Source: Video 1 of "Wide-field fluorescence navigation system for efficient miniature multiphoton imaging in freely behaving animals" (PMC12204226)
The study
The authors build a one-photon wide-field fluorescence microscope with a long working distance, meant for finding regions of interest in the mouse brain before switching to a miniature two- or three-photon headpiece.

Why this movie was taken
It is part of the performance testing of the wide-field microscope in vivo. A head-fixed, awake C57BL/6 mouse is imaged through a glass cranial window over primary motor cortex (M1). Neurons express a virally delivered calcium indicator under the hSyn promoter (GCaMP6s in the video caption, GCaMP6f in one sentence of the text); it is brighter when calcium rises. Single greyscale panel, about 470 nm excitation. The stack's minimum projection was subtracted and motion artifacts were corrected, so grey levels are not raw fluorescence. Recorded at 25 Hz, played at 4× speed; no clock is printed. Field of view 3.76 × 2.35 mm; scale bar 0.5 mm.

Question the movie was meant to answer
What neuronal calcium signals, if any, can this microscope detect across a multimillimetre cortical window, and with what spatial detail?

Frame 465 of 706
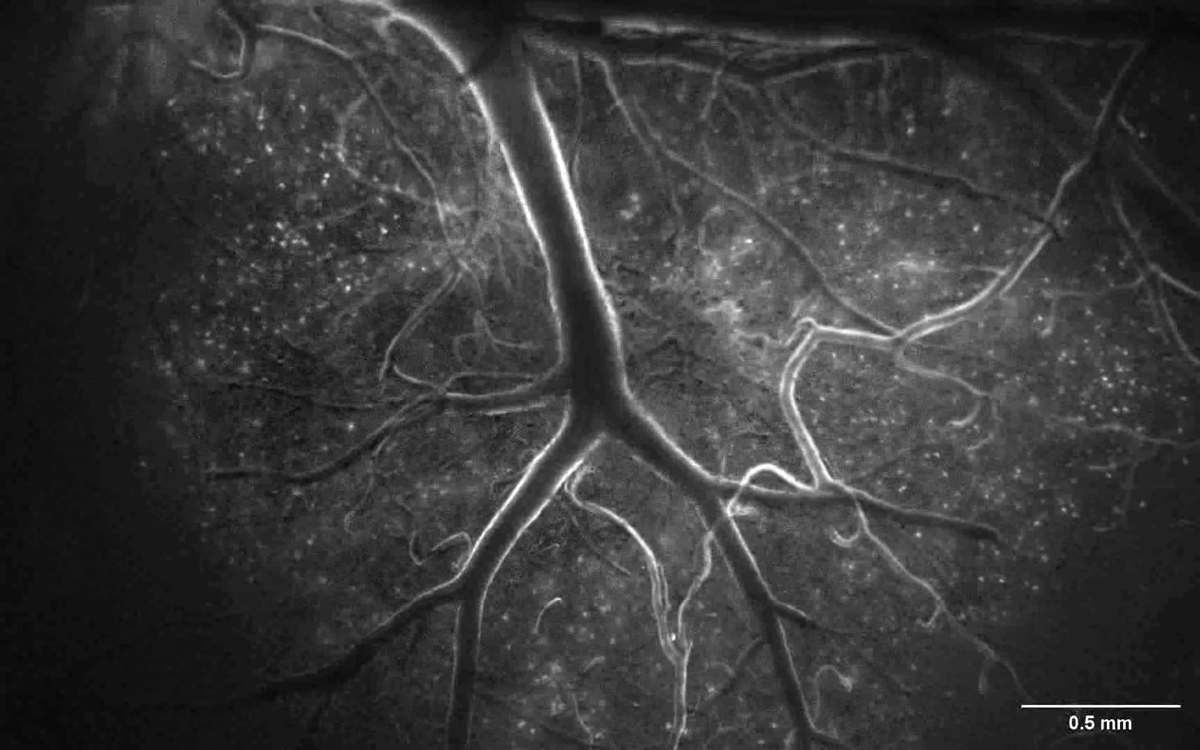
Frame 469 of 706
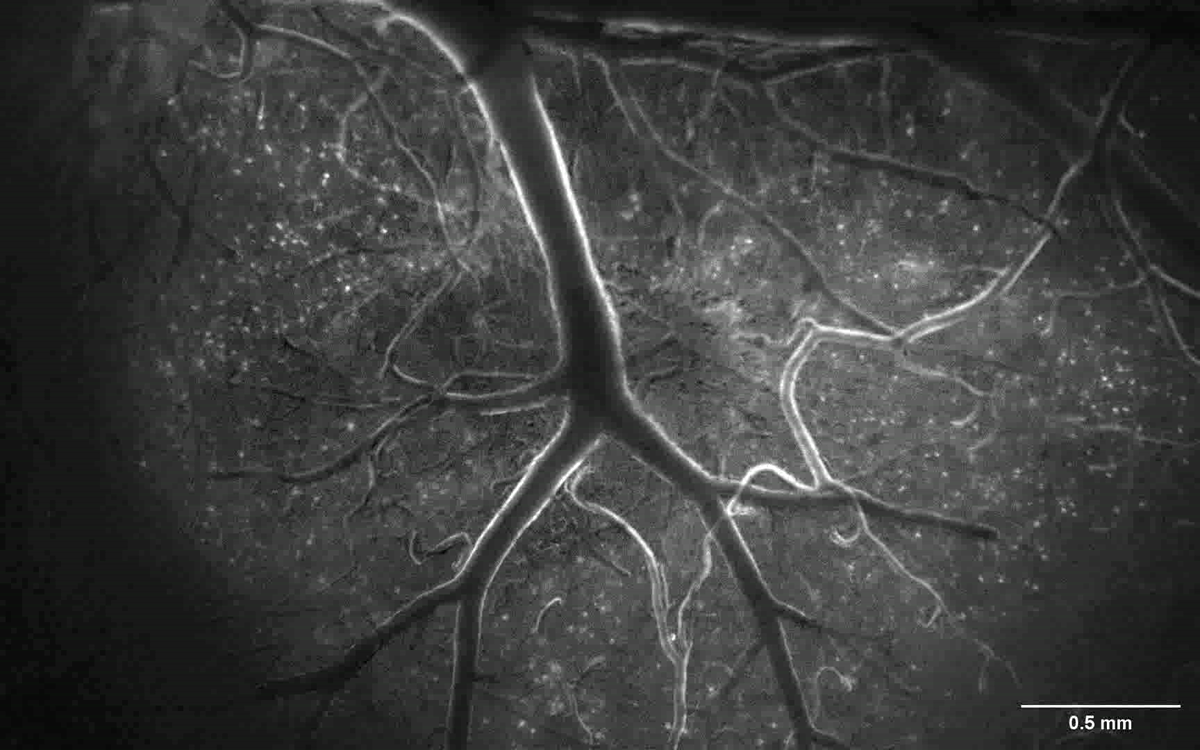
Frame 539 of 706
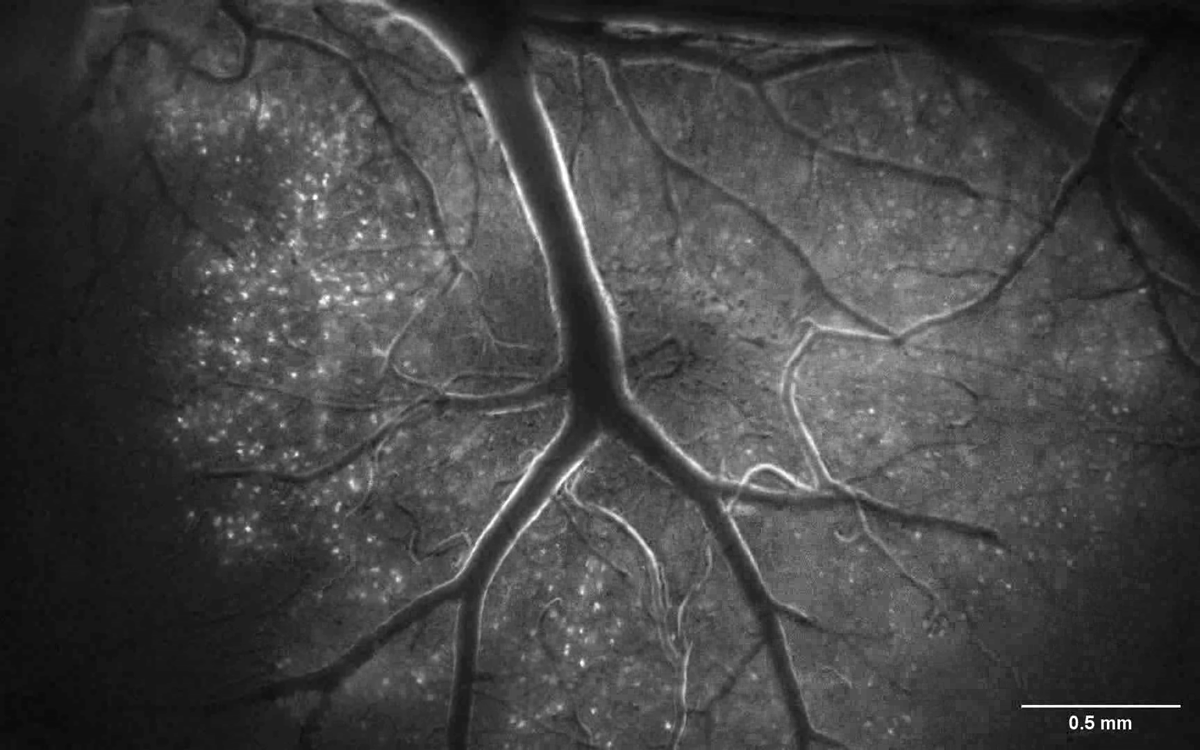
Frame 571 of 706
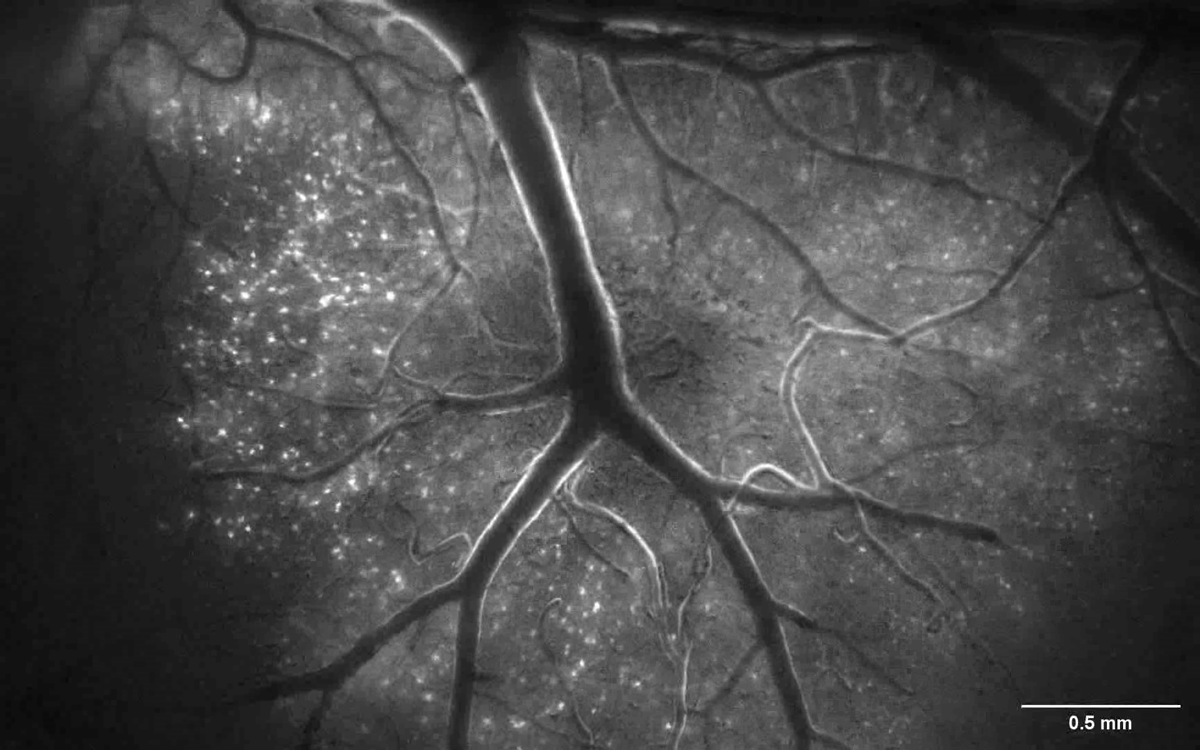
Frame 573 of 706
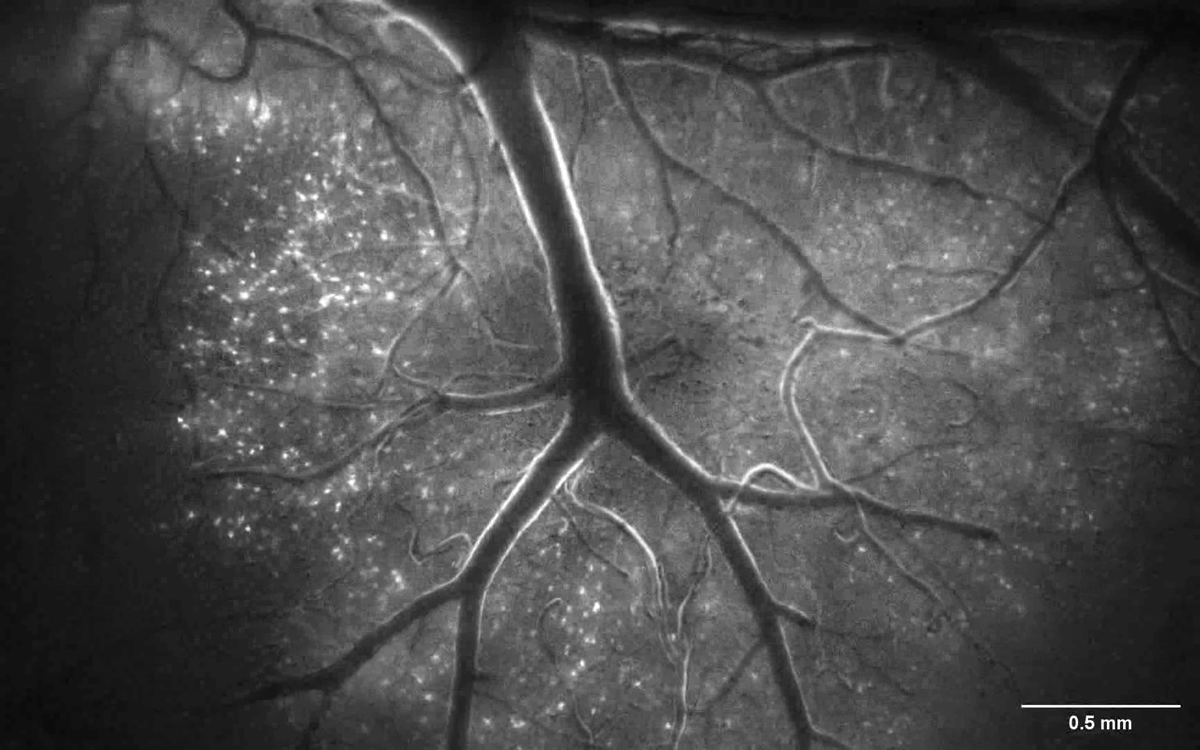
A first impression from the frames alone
A brief mechanical or optical disturbance precedes the largest dilation and recruitment. In order, the vein walls and a spot where the arteriole meets the lower vein branch brighten near 465-469. A smooth dome of light flashes just before 469. The looping arteriole then widens (about 32 to 39 µm in the notes), and many dense-patch somata brighten from about 503-539. The notes treat these separately. One movement or arousal onset could shift the brain, change the light, dilate arterioles and recruit neurons. Locomotion is known to dilate cortical arteries in awake mice, but behaviour is not shown and this is a single sequence.

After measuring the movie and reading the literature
Light flash, then wider arteries and cell turnover
In one mouse, a single brief glow over part of motor cortex came shortly before surface arteries seemed to widen and a different set of bright cells took over, but no sudden brain shift is seen and the flash-then-widening pairing occurs once and does not repeat in the film.

The first reader proposed that one movement or arousal onset shifted the brain, changed the light, widened an arteriole and recruited neurons. The needed tests are behaviour, the shifts removed by motion correction, and many bouts. None can be run on this material. The one repeat test available, inside the film, went against the link.

Seen: between frames 465 and 467 a smooth dome over the left cortex rises by about 29 grey levels, 17 times ordinary step noise, and fades by about 475. It happens once. Cells do not take part: 7 of 350, 0 of 62 and 0 of 200 show a step. It could be calcium in fine processes or deeper cells; its poor match to ordinary activity and a colour offset after it keep stray light or a processing fault open.

The mechanical part is not supported. Whole-field residual position moves by about 0.1 pixel or less across 463-469; one window has a blip at 467 of a kind seen at other times. Vein walls brighten at 465, but six other steps are larger. Correction may have hidden a shift.

Three of three arteriole segments then look wider, steepest at 481-497. Minimum subtraction distorts widths, so 32 to 39 micrometres is not a diameter. Fits place a slow start at 451-463 in 5 of 6 measures, but that early slope is weak.

The 'recruitment' is narrower than I first had it. Bright peaks rise from 77 to 143 in the patch and 14 to 24 between the lower veins, and fall from 51 to 15 on the right. Yet cells chosen beforehand do not rise on average. One set fades as another takes over, mostly after frame 495-505. Changing activity or a changed focal plane could both do this.

The pairing is 1 of 2: the dilation at 155 had no flash, and the brightening at 67 had no steep dilation. In favour, the dilation after 467 is the largest that follows any tested brightening; chance proximity is about 3 to 6%, judged after looking. The other movies cannot test it.

The source text, Figs 5 and 6 and the supplement examined do not report it. The nearest paper shows pial dilation with neuronal calcium during locomotion; sleep and fidgets also dilate arterioles, and flashes are known in some GCaMP6 lines.

An unrecorded state change is the most ordinary explanation for the dilation. The flash remains a single unexplained event, and its role as trigger is untested.

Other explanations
1. First reader's one disturbance that shifts the brain, changes light, dilates and recruits: 8%. For: order 465, 467, 485-493, then cells (1 of 1). Against: no sudden residual shift; vein-wall step ranks 7th; dilation at 155 without flash; event at 67 without dilation. Not excluded: movement removed by Image Stabilizer.

2. Chance proximity (overlaps the best reading): about 40%. One flash within 20 file frames before either of two dilations: 40/706, 5.7%; before the largest only, 2.8%. Chosen after looking, so weak both ways. In favour of a link: of 10 abrupt brightenings with a usable value, 467 is followed by the largest dilation change (+2.03; next +0.95 at 125).

3. Flash as stray light, illumination change or processing fault: 30%. For: smooth, single, no cell response, poor match to ordinary activity. Against: confined dome, multi-frame fade. Green chroma offset in frames 469-479 as in frames 1-11 shows altered coding right after the flash; steady cell contrast across it argues against a splice.

4. Interictal-like GCaMP event: 10%. For: brief, diffuse, motor cortex. Against: 1 event in the film; published ones exceed 0.1 Hz in transgenic lines.

5. Sleep or its end as the state change: 15%, inside the best reading. No sleep measure.

6. Focus, tilt or tissue displacement explaining cell turnover: 30%. For: the bright set swaps (map correlation 441 v 561 is 0.32 in the patch, null at the same gap 0.46; lower 0.36 v 0.69; right 0.57 v 0.71); slow drift accompanies dilation. Against: no lateral shift restores the map in patch or lower group; fixed-cell width barely changes (15.3 to 16.1 um), though those cells were picked with the event included.

7. Right-side dimming: blood absorption, defocus or suppression, not separable (r with dilation -0.73; -0.80).

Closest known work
Nearest: PMC7556878 (opened at passages). Locomotion in awake head-fixed mice dilates pial arteries (17.6% in controls) and raises pan-neuronal GCaMP signal. Same: pial dilation with neuronal calcium change. Differs: behaviour measured, somatosensory cortex, many vessels, no flash. Left as new here: one flash before one dilation, and turnover of bright cells after it, both n of 1.

PMC7758068 (opened at passages): sleep gives arteriole dilations larger than awake ones. Differs: arousal scored, no cell-resolved calcium in the passages read.

PMC8802326 (opened at passages): review; fidgets and arousal drive neural and vascular changes; dilations over 10% without movement suggest sleep.

PMC5604087 (opened at passages): brief wide-field flashes in frontal and motor cortex of some GCaMP6 transgenic mice, perhaps mainly neuropil. Differs: >0.1 Hz, transgenic, LFP-verified.

PMC11265795 (opened at passages): AAV-synapsin GCaMP microwaves in hippocampus, not neocortex (n > 20 mice); slow and cellular.

PMC11209646, PMC10592480: abstract openings only.

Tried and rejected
Soma traces from peaks chosen with the event included suggested general brightening; independent selection removed it and selection-free counts plus two cell sets showed turnover. Half-rise frames for somata (529, 515) come from the biased set; the later-set trace in a check agrees only that the rise is mostly after 495-505. Peak-wise FWHM suggested right-side blur but is biased by low contrast. Pixelwise flash resemblance was indecisive. Borders did not recover shifts. Cross-correlation of dilation with patch somata peaked at 58 frames, r 0.75, in a range of plus or minus 120, but rests on two slow events and biased cells, so is not used. First registration script failed and was rewritten. Two searches for brain motion in the skull found nothing directly relevant.

